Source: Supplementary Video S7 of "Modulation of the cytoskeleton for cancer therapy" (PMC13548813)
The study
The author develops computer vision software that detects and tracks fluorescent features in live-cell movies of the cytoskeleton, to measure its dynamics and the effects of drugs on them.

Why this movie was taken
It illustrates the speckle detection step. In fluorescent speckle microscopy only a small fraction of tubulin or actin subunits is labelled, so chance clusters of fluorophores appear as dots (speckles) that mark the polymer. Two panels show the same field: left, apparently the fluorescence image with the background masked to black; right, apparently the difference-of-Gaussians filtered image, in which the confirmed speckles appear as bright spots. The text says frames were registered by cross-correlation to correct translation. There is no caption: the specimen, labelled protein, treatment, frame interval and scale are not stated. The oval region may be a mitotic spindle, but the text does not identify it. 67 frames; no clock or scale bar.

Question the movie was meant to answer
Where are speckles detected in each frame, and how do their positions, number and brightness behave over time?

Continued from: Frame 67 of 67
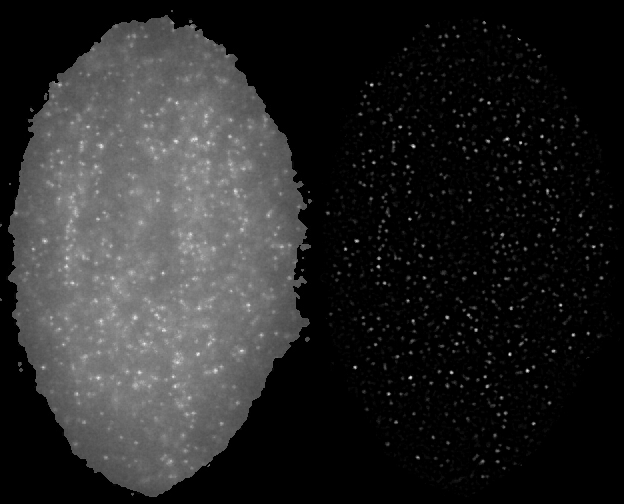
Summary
This polymer array is probably a metaphase-like mitotic spindle of sparsely labelled microtubules, though neither specimen nor protein is stated. Its two halves flow toward opposite ends throughout. In every step that can be matched well, upper and lower speckles separate by 1.1 to 1.7% of the array's length, apart from two larger steps that were probably longer intervals. Whole-image movement cannot produce this. By frame 63 the accumulated separation is about 80% of the array's length, yet in the unmasked recording that length changes by only a few per cent. Polymer must therefore be lost toward the poles and replaced nearer the middle, as in flux known from other spindles, where kinesin-5 drives the sliding (PMC5814149).

Near the middle, speckles moving both ways share the same columns. The labelled polymer is also replaced quickly, and even flow-following matches are nearly lost after about five frames. Elongated gaps across the middle persist for most of the movie. At frame 64 the pattern jumps, probably through missing time with some change of focus; flow is visible again afterwards.

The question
The movie answers well in relative units. Speckles are detected throughout the body, sparser in the equatorial gaps and often aligned in columns. They move poleward in both halves by about 0.6 to 0.7% of the array's length per frame, slightly slower nearest the ends, and most trackable ones last only a few frames. Their number stays roughly steady, about 380 to 480 per frame when judged against the local haze; frames 36 and 57 look sparse only because they are dim. Frame-to-frame brightness mostly follows the surroundings or display scaling and does not report assembly. Over the whole movie the haze above the surroundings roughly halves while the surroundings do not dim, so uniform bleaching alone is an unlikely cause; thinning, polymer loss, local bleaching or focus could contribute. Without a frame interval or scale, neither speed nor lifetime can be given.

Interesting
First, steady length with strong flux means that sliding, assembly and disassembly are balanced. Confidence in the flow is high and in the balance good, as length comes from the unmasked outline. Kinesin-5 inhibition should stop the flow, and a marker of growing plus ends would show where polymer is added.

Second, polymer of both polarities interpenetrates: in the central bundle two speckles part from one site over frames 36 to 39, and other pairs pass each other. Bright groups that keep their place are thus sites of transit and exchange. Confidence is moderate to high. Photoactivating a stripe across the middle should split it in two.

Third, individual speckles vanish long before they could travel from middle to pole, which would take some 70 to 80 frames. The spindle is therefore probably tiled with short-lived microtubules, as in egg-extract spindles, where they last about 20 seconds (PMC5814149). Confidence is moderate, since blinking and focus also end tracks.

Fourth, the gaps lie in a row across the equator and one stays sparse from about frame 10 to frame 63. Chromosomes could exclude polymer there, with moderate confidence; a DNA marker and optical sections would decide.

